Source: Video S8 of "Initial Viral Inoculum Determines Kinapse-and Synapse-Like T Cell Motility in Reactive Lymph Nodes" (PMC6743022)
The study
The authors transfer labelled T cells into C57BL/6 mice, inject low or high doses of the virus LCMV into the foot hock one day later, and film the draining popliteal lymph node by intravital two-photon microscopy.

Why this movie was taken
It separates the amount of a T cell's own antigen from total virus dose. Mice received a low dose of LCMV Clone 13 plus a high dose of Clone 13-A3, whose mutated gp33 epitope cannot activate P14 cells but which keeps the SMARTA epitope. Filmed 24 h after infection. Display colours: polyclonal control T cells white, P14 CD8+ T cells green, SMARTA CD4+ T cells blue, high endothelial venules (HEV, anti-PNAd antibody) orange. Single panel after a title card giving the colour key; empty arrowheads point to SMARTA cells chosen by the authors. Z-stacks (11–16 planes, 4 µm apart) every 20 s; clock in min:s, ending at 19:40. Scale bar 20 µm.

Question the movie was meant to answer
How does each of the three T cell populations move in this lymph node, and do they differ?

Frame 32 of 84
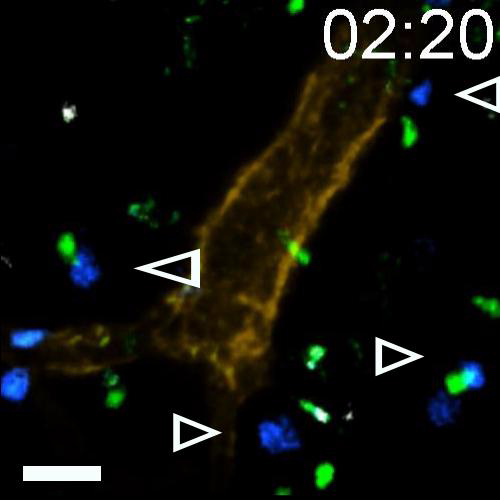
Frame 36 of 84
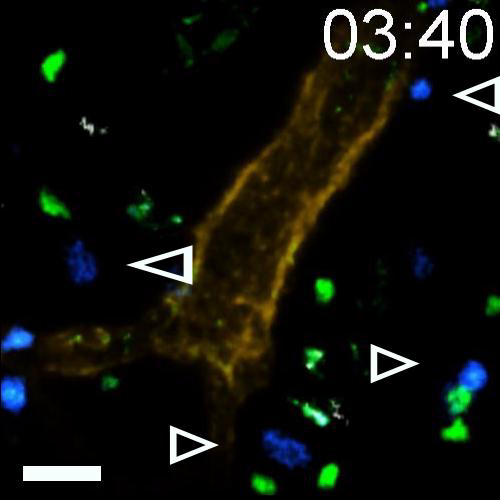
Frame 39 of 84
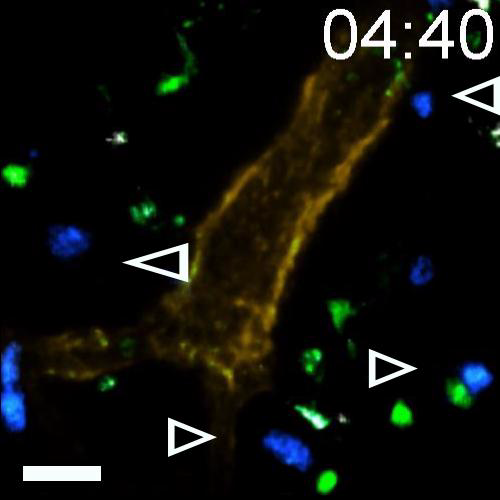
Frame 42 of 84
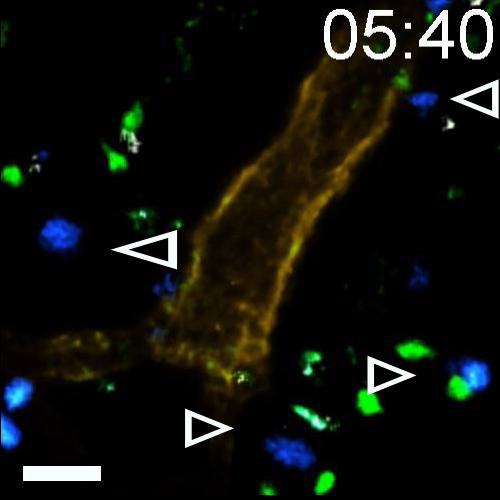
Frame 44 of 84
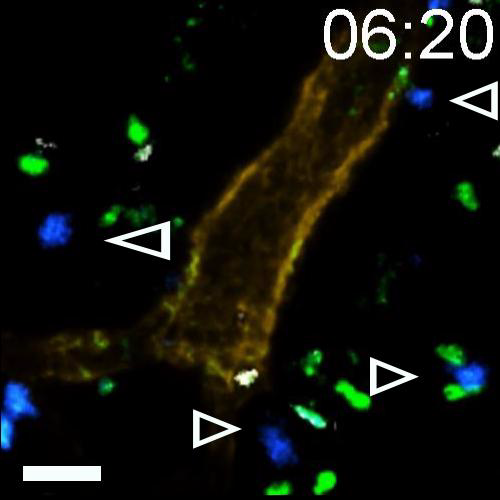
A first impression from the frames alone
P14 cells repeatedly visit slow SMARTA cells and leave: guided search or chance?. Seen: the left SMARTA site is visited at about 01:20–02:20, 08:00–09:00 and 13:00–14:20. The right SMARTA cell has P14 contact or overlap for much of the first ten minutes and again near 12:20 and 14:40–15:00. The SMARTA cell over the junction is visited at 15:40–16:20. P14 cells often slide along the flank before leaving. Established: in other systems chemokines such as CCL3 and CCL4, made where CD4 cells engage dendritic cells, can draw naive CD8 cells. Inference: plentiful SMARTA antigen may recruit P14 cells to licensed presenting cells even where gp33 is absent. Cell density and overlap in projection could also produce these visits.

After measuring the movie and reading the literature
CD8 visits to CD4 cells fit chance
In this lymph-node movie, killer-type (P14) T cells met slow helper (SMARTA) T cells 14 times against about 11 expected by chance, with no detected steering toward them, while one of 21 tracked helper cells kept the same-looking killer cell at its side for almost eleven minutes for a reason the movie cannot show.

What the movie cannot test comes first: it is one projection of one field, with no labelled presenting cells and no blockade. So true contact and mechanism are out of reach; only contact frequency and approach direction can be measured.

Mice got a low dose of LCMV carrying the P14 epitope and a high dose of a mutant keeping only the SMARTA epitope. The reader saw P14 cells come to slow SMARTA cells and leave.

The encounters exist. The left SMARTA is met three times and the junction cell once, near the stated times; the upper cell has only brief contacts, beside an immobile green body on the vessel edge. The right SMARTA differs: a P14, apparently the same one, stays at its side in 33 of 33 frames, 00:00-10:40, about 5 um between centres, moving around it before leaving.

Frequency fits chance. Across 21 SMARTA fragments there were 14 contact onsets against 11.0 in displaced placements, and 13 of 21 had no contact. Removing only the companion P14 leaves 33 contact frames against 30.6. The intervals reach about twofold, so modest enrichment is not excluded. Three results lean the other way: pooled objects gave a ratio of 1.94 (CI 1.28-3.03), control T cells showed no excess on SMARTA, and one unmarked SMARTA had 3 onsets against 0.5 (p 0.04, uncorrected). But P14 were as enriched around control T cells (2.24), and with SMARTA tracks as the unit the overall interval includes 1.

Direction shows no attraction: mean cosine -0.135, CI -0.31 to 0.03, over 94 steps in 15 tracks. Added attraction of 1 um per step gave +0.07, so weaker attraction could be missed.

In five other movies no P14-SMARTA run exceeds three frames, but they hold 1-8 usable SMARTA tracks each and none has this virus mix.

The long pair is unusual: no run of 33 in 2,714 placements, and above-null step correlation, 0.23. That prolonged proximity is seen. A shared presenting cell is inference; a slow patch of tissue is a live rival, since another green cell-sized object stays put nearby without SMARTA. At 4.6 um/min in 2D the companion would not even count as synapse-like in the paper (below 4).

The paper reports essentially no synapse-like P14 here, with a few high-arrest tracks in Figure 5E, and I found no encounter analysis in what I read. It suggests common DC platforms at 72 h only. Stable CD8-CD4-DC complexes are described in spleen (PMC5501581). What remains new is one pair.

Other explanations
1. CCL3/CCL4-type attraction of P14 to SMARTA-licensed presenting cells (about 10%). For: known in other systems; onsets slightly above expectation (14 vs 11.0). Against: CI includes 1; mean cosine -0.135, CI to 0.03; P14-control enrichment is as high (2.24). Attraction below about 1 um per step would be missed.
2. Projection overlap at different depths (about 45% as part-cause of brief visits; about 15% for the long pair). For: cyan overlap, as if one cell lies above the other, at frames 31, 33-34 and 62. Against for the long pair: mostly edge-to-edge, shapes fitted to each other, frames 40-57.
3. Locally slow region for the long pair (about 25%). For: a bright green cell-sized object at (326,466) is present all 60 frames, net 1.6 um, 2% SMARTA contact. It could be an arrested, dead or autofluorescent cell. Against: the companion keeps moving around one SMARTA (bearing 76 to 168 to 22 degrees).
4. Direct stable CD4-CD8 adhesion for the long pair (about 10%). For: described in spleen. Against: not separable here from a shared presenting cell.
5. Colour bleed. Explains part of the first excess: 0.279 fell to 0.167 under a stricter green rule.

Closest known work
Nearest paper opened: PMC5501581 (passages). Same: CD8 cells in stable contact with CD4 cells and in ternary complexes with the presenting cell, CD8 cells rolling on the DC surface; it also cites CCL3/CCL4 and CD8 accumulation at CD4 sites. Differs: spleen, peptide-antigen model, labelled DCs. Left as new: only one long P14-SMARTA pair at 24 h in this infection, with the cause unseen.
PMC6743022 (source, opened): same data; suggests a common DC platform at 72 h high dose, does not test encounters at 24 h.
PMC3499258 (keyword search returned only its reference list): cites Castellino et al. 2006 (chemokines guiding naive CD8 cells to CD4-DC sites) and Beuneu et al. 2006 (CD4 help recruiting CD8 around DCs); neither opened. These titles are the effect the reader proposes.
PMC6579912 (not opened, abstract only): model of T cell-to-DC attraction.

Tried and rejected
First-pass contact rate 0.279 vs 0.089: inflated by cyan bleed and autofluorescent bodies. Time-shift null: little use for slow cells (0.194 contact retained), though junction, upper and right tracks exceeded it. Excluding the whole right-hand zone (0.068 vs 0.084) was chosen after seeing the data and also dropped later visits; replaced by removing only the companion P14, which gives the same answer. Population-level excess: the CI excludes 1 with objects pooled but not when SMARTA tracks are the unit (0.78-3.9). The placement p for the long pair is after-the-fact, one movie, slow bodies masked, so it shows prolonged proximity is unusual, not its cause. Enrichment ratios also exceed 1 without cognate reason elsewhere: control on SMARTA 1.89 in Video 1; P14 on control 4.35 in Video 2. P14 on SMARTA was 1.22 and 1.52 there, both CIs including 1.

